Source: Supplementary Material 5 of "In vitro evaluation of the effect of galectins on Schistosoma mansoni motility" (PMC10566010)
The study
The authors keep adult pairs of the parasitic flatworm S. mansoni (from infected mice) in 24-well plates and test whether the sugar-binding proteins galectin-1, galectin-2 and galectin-3 act directly on the worms.

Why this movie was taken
It is one of a set of seven videos from the motility assay. One adult pair per well was kept in serum-free RPMI-1640 medium for 24 h at 37 °C, 5% CO2, with 10 µM recombinant mouse galectin, its control PBS, the drug praziquantel (10 or 100 µM, positive control), or its solvent DMSO. Which treatment this file shows is not stated. It is a single-panel colour view through a stereo microscope with a digital camera; no fluorescent marker is used, and the worm material appears dark on a pale pink-orange background. No clock or scale bar is visible in the frames supplied, and the frame interval is not given. Motility was scored by eye from 0 (no movement) to 4 (normal).

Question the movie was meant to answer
What are the posture and movement of the adult worms after 24 h in the test condition?

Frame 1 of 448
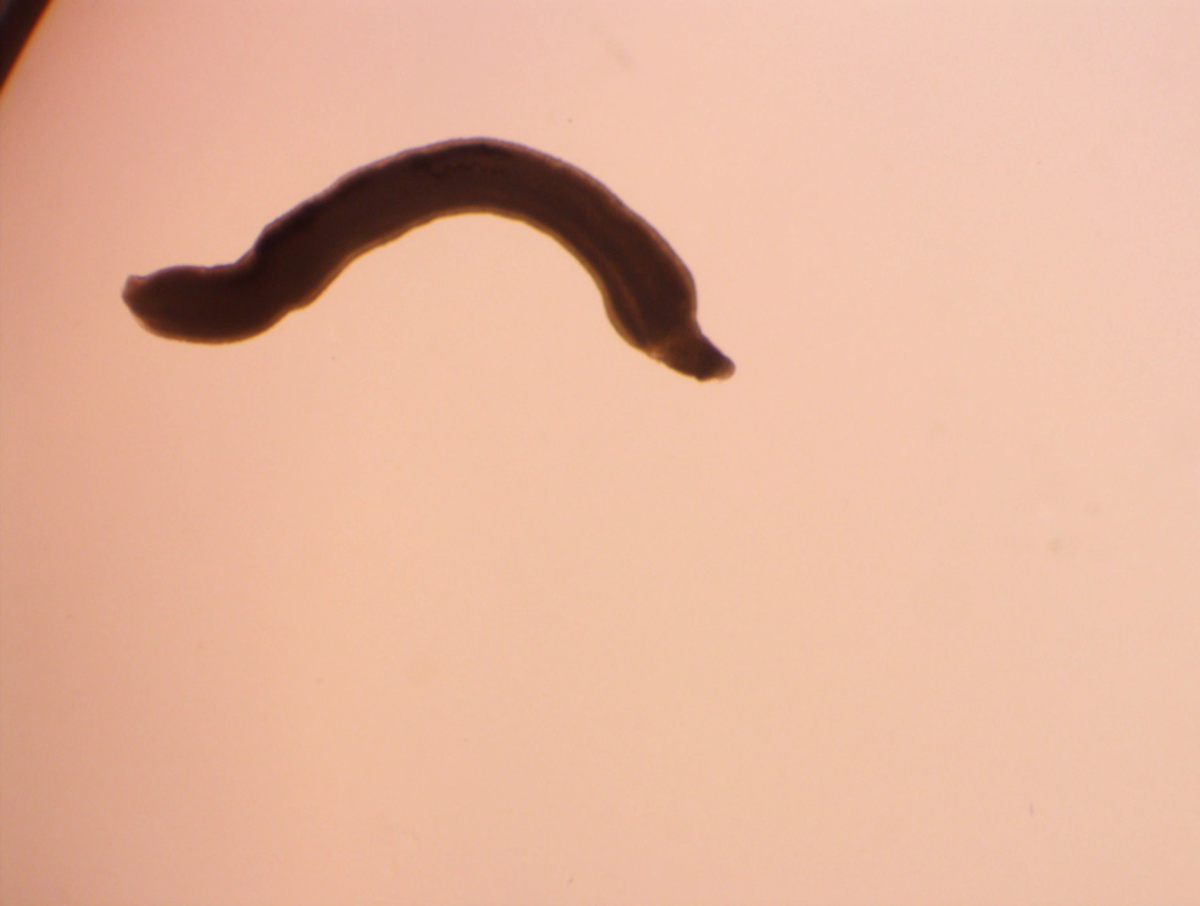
The system is an adult *Schistosoma mansoni* pair, a blood fluke couple that in the host lives in the mesenteric veins. The muscular male folds his flattened body into a gynecophoral canal that holds the slender female. Circular, longitudinal and dorsoventral muscle beneath a syncytial tegument bends and lengthens the body under nervous control, while oral and ventral suckers grip the vessel wall. Praziquantel is known to activate a schistosome TRPM channel, letting calcium in and causing spastic contraction and tegument damage. Galectins could instead bind sugars on the tegument surface; the assay asks whether that binding, or any treatment, disturbs neuromuscular function over 24 h.

Here one stout, arched body lies free in the medium, most likely the male. Its narrow end, set off abruptly from the wider trunk, is probably the forebody carrying the suckers, and the lengthwise lines just behind it fit the infolded canal margins. No separate female is visible; she may be enclosed, since the dense trunk hides its contents. The outline is continuous, without obvious large blebs, and the worm is bent rather than tightly coiled. Its thickness could reflect sustained contraction or simply a male's normal build, so one still cannot reveal motility or treatment.

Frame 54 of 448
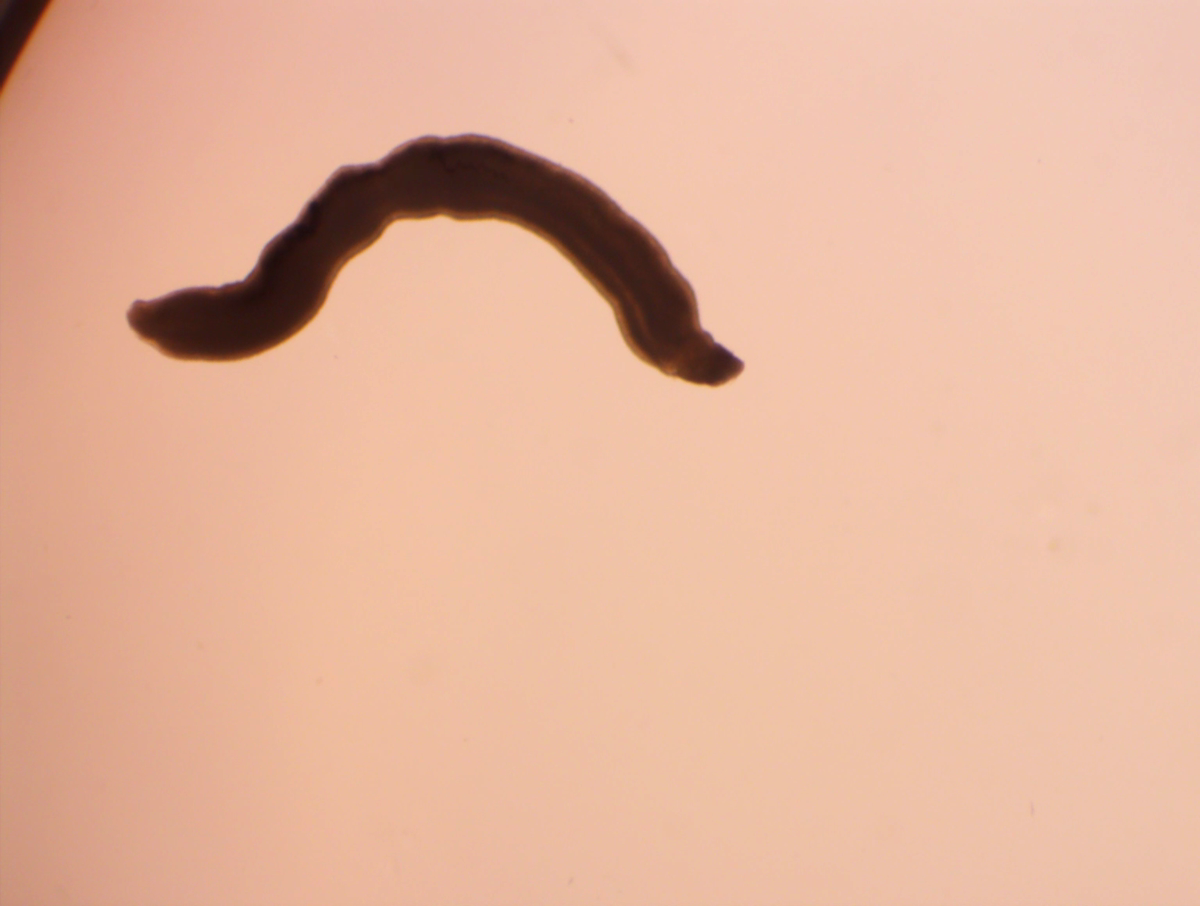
The worm is alive and its body-wall muscle is working: ring-like squeezes reshape the trunk while the animal stays in place. After a quiet start, two pairs of notches appear on both margins, one near mid-body and one about a third of the body length from the tail tip, then deepen and partly smooth out as the rear half bends more sharply and its tip swings sideways. Because segments change shape relative to one another, passive drift cannot explain this. Circular fibres probably pinch the notches and push tissue into the swelling between them; the body ends about 3% longer, so overall longitudinal shortening is not needed. The front notch leaves the dark gut line where it formed and moves rearward by about 6% of body length, and the rear notch follows late with a smaller shift, so these squeezes travel slowly along the body wall.

At the other end, the trunk just behind the presumed forebody becomes slimmer and straighter, and the forebody slightly blunter, so activity is not confined to one region. This argues against complete paralysis or fixed spastic contraction, and against a score of 0. The movement is still modest, with no crawling, and it does not identify the treatment.

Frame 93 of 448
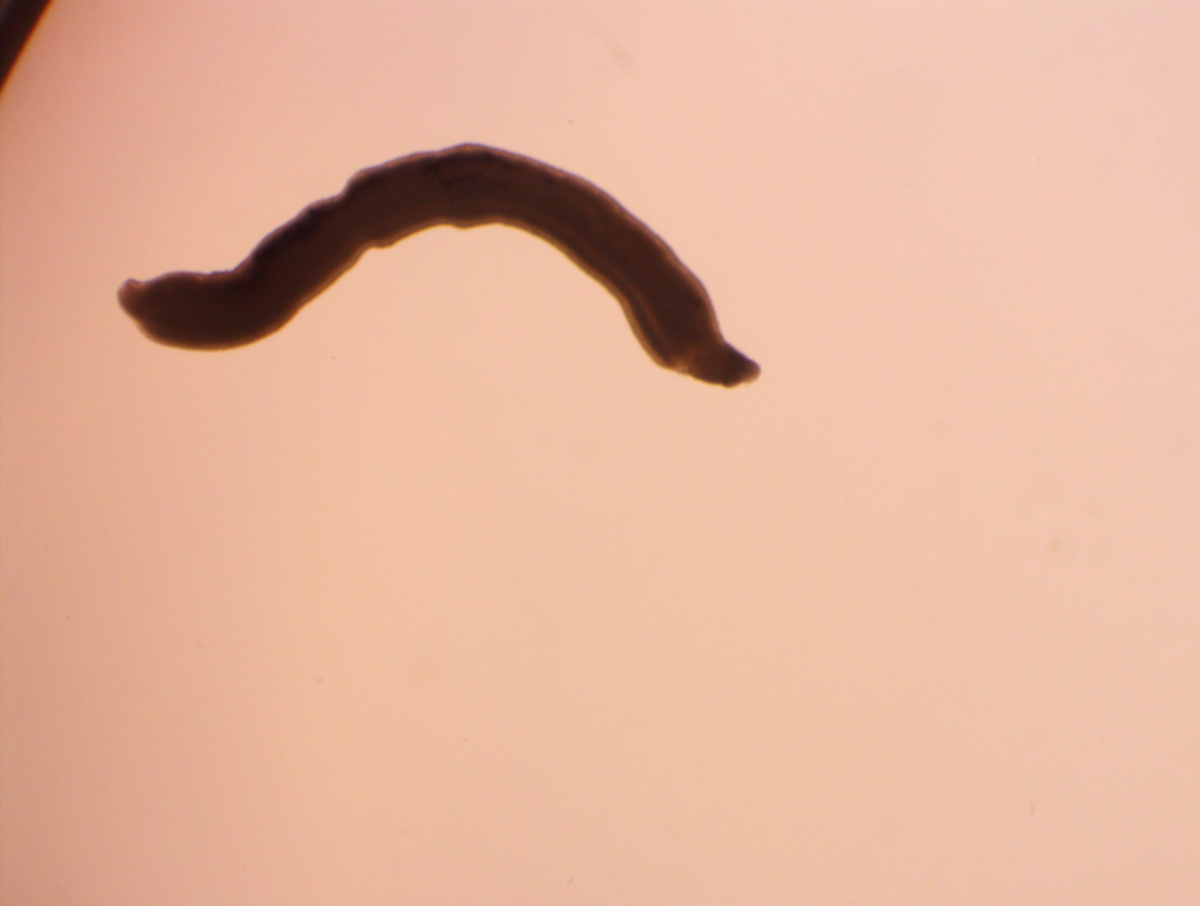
The worm's body wall relaxes and then contracts again, so its muscle can still release tension as well as generate it. The front notch keeps creeping tailward as it fades, and both pairs are gone by the middle of the interval, leaving smooth margins. The arch flattens and the two ends move apart, mainly by unbending, since body length hardly changes; longitudinal fibres along the inside of the bend are probably easing. Near the end, a fresh pair of notches appears quite quickly about a third of the body length from the tail tip, close to where the earlier rear pair formed, probably from renewed circular-muscle contraction. Two episodes suggest recurring activity but do not establish a rhythm.

The tail takes part separately. A constriction just ahead of the rear tip sharpens early and pinches off a small knob, then slides toward the tip and becomes shallow by the end, as if circular fibres contract in sequence toward the rear. The presumed forebody lengthens only slightly. This further weakens the case for fixed spastic contraction, though the worm still does not crawl. Its movement remains subdued, which fits reduced motility or a quiet spell.

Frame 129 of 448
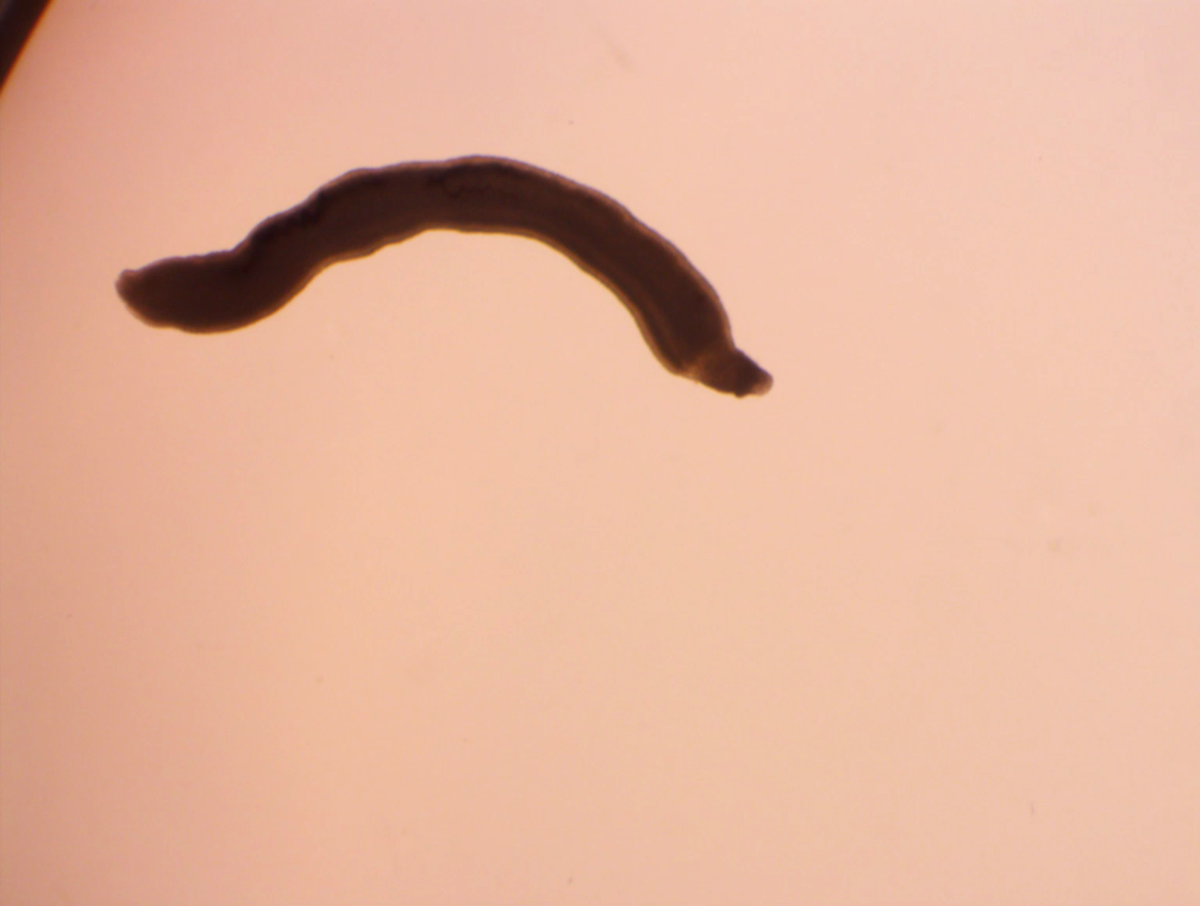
The worm drives a squeeze rearward along its trunk, so circular muscle is contracting in sequence and relaxing behind the moving front. The paired notches about a third of the body length from the tail tip first sharpen in place while the rear bends more steeply and the two ends draw closer. They then broaden and shift tailward by about 7% of body length, crossing the dark gut pigment beneath them while a landmark farther forward stays put. A true displacement of the constriction therefore fits better than one fold fading beside another.

Body length hardly changes throughout, so the closing of the ends comes from bending, with longitudinal fibres probably tightening on the inside of the arch and yielding on the outside. The body then eases back: the arch flattens, the ends move apart beyond their starting separation, and the travelling notch softens into shallower folds.

The earlier tail knob has gone, leaving a smoother tip. The presumed forebody changes little. The trunk neither coils nor stays shortened, which again argues against fixed spastic paralysis. The worm gains no ground, so its waves remain weak and do not propel it.

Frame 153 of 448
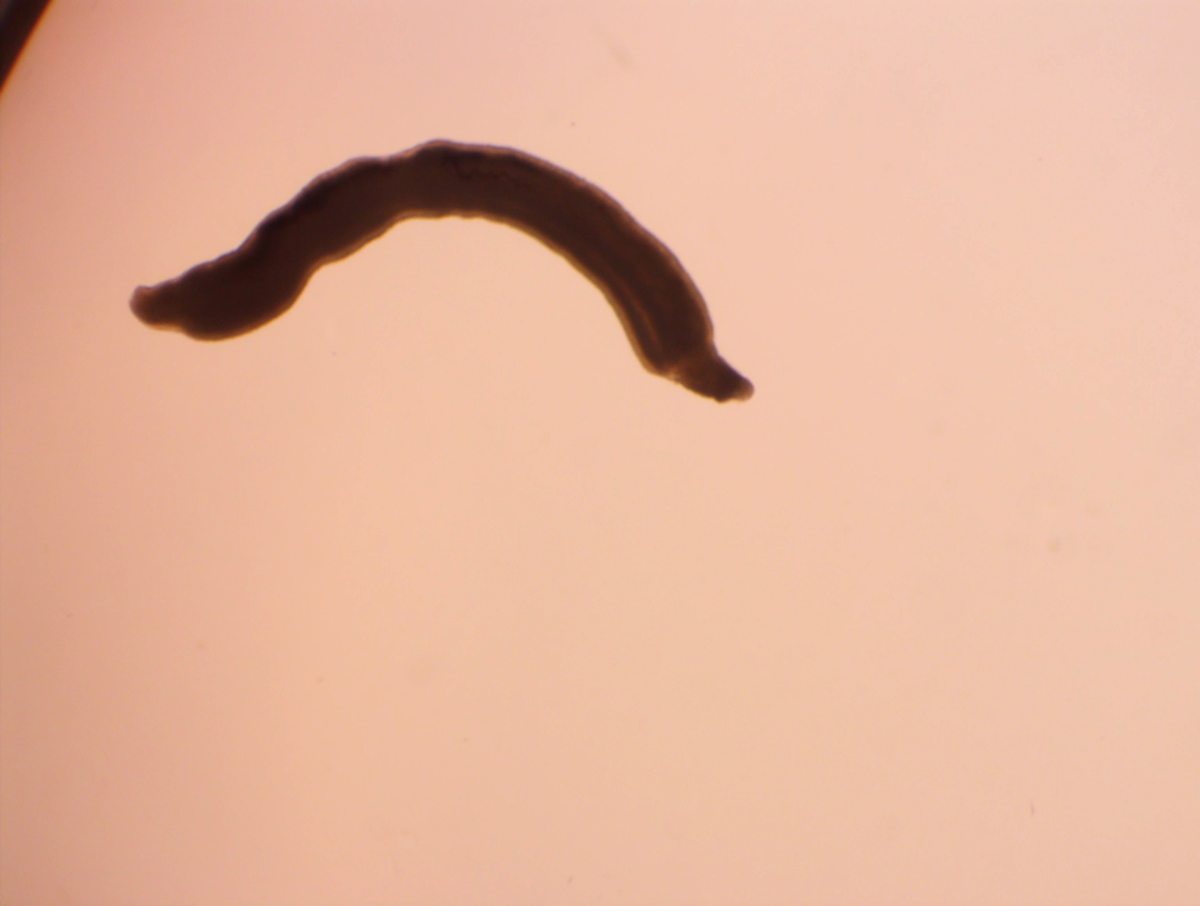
The worm begins another contraction after a brief pause, and this time its body wall tightens at two places together. The trunk barely changes for about the first half of the interval, apart from the previous squeeze creeping a little farther tailward as it weakens. A new notch then forms behind the top of the arch and deepens, well ahead of the old one, while a waist near the rear tip sharpens and moves slightly tipward, narrowing the tip into a knob again, as it did between frames 54 and 93. Circular fibres are probably squeezing at both sites.

As these constrictions develop, the arch steepens and both ends draw inward, mostly by bending, probably because longitudinal fibres are shortening along the inside of the bend. The older step on the rear outer margin becomes shallower, while the inner margin opposite folds more sharply.

A fresh constriction arising ahead of an older one that has already moved rearward fits repeated, slow rearward waves, although no single notch can be followed from mid-trunk to tip. The ends approach each other almost equally, so the effort bends the worm without moving it along: activity recurs, but still without crawling.

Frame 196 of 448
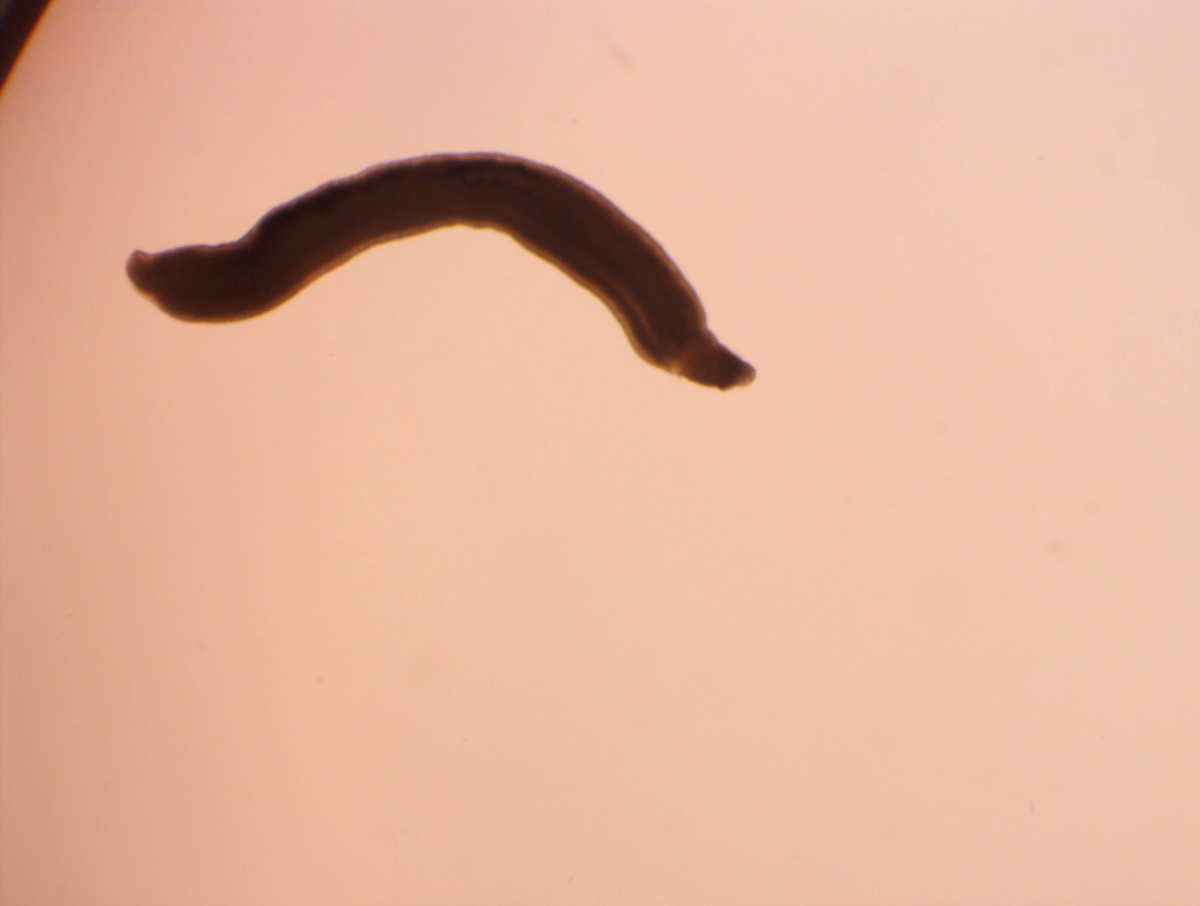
The worm runs its two squeezes rearward until they fade, then shifts its effort into bending the rear body the other way. The notch behind the top of the arch softens while moving tailward by about 6% of body length, and the sharp inner fold opposite the rear step smooths out, as circular fibres probably contract in turn and relax behind the moving front. The waist behind the rear knob slides toward the tip at the same time, until the knob merges into a blunter tail. The step on the rear outer margin, by contrast, deepens almost in place and the tail swings outward, giving the trunk a shallow S. Longitudinal fibres on the outer side of the rear are probably shortening while those opposite yield.

The body shortens by about 3% and the front trunk thickens, which fits longitudinal contraction of a nearly constant-volume body. The arch flattens, yet the ends separate only a little, so the worm again changes posture without crawling.

The outer step acts as a bending hinge, distinct from the passing constrictions. Waves and bends of opposing muscle regions thus persist side by side, but remain slow.

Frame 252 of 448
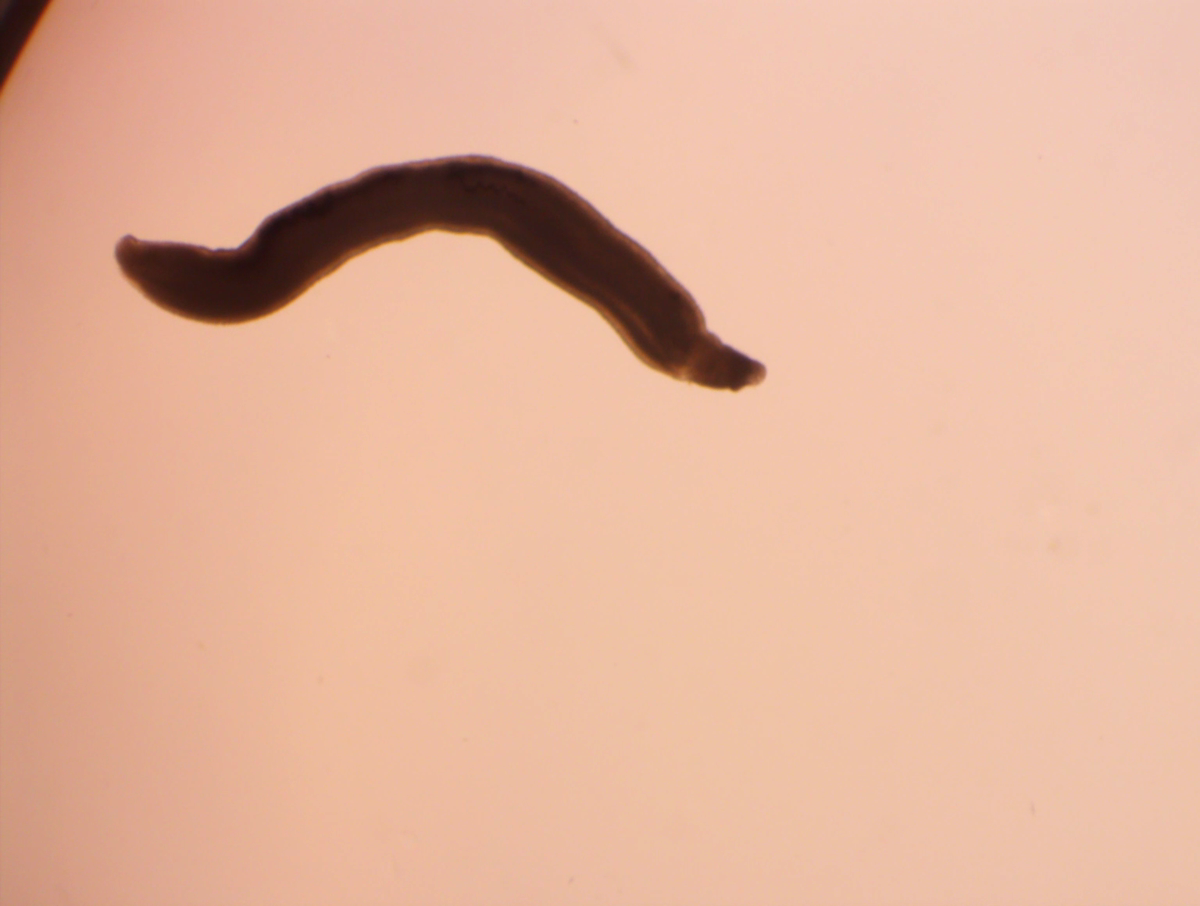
The worm squeezes its trunk near mid-body, then releases it while the rear body keeps bending outward. A notch forms early at the top of the arch, farther forward than the squeeze around frame 153 and beside the dark gut line. As it deepens, the inner margin opposite becomes angular and the body kinks there, probably because local circular fibres tighten while longitudinal fibres shorten along the inside. The notch creeps rearward by only about 3% of body length, then stalls and softens there, so this squeeze spreads much less than those that began around frames 93 and 153.

The rear step persists throughout and sharpens as the tail lifts and tapers, deepening the S; longitudinal fibres on that side probably hold and slowly add tension. The trunk behind the forebody straightens, and the forebody lengthens slightly.

The ends draw in marginally at the kink, then move apart past their starting separation even as the S deepens; the body lengthens by about 3%, so longitudinal fibres are probably easing overall. Contraction thus remains reversible, but slow, and the worm still does not crawl.

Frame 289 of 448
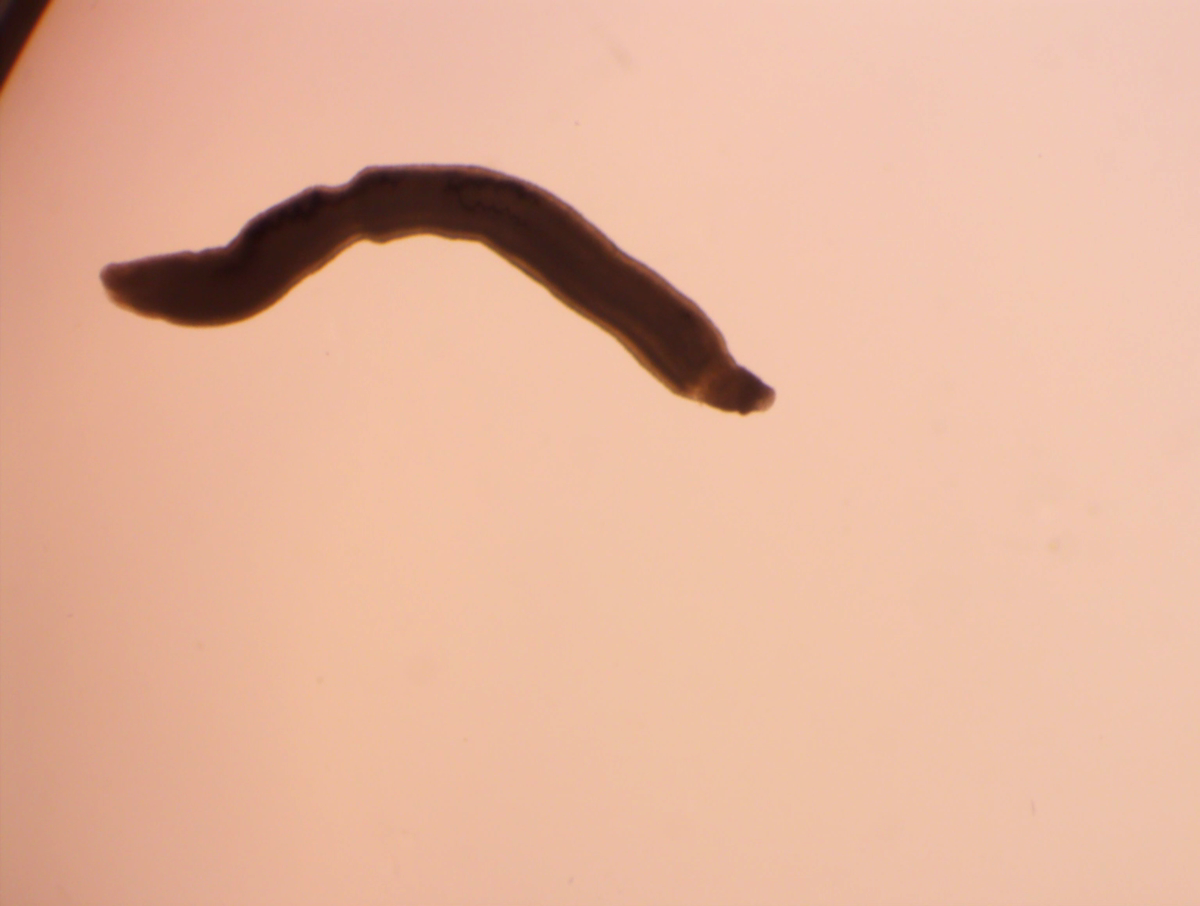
The worm tightens its trunk again while releasing the bend in its tail, so neighbouring muscle regions can change in opposite directions. Little happens at first beyond slight lengthening. A notch then grows on the outer margin behind the top of the arch and sharpens late, with a smaller indentation on the inner margin opposite, probably as circular fibres squeeze that segment. It lies about a third of the body length from the tail tip, where the squeeze of frame 93 began, and clearly behind those that began around frames 153 and 212. Squeezes can therefore start at more than one place in the rear half of the trunk.

The ends do not draw in this time. They move slightly apart as the front trunk slims and straightens and the body lengthens by about 2–3%, consistent with squeezing a nearly constant-volume body while longitudinal fibres ease. Behind the notch, the long-lasting rear step opens and the lifted tail swings back, flattening the S, so the held bend was reversible tone, not a fixed contracture. The forebody only dips and blunts slightly. Movement remains slow and local, without crawling.

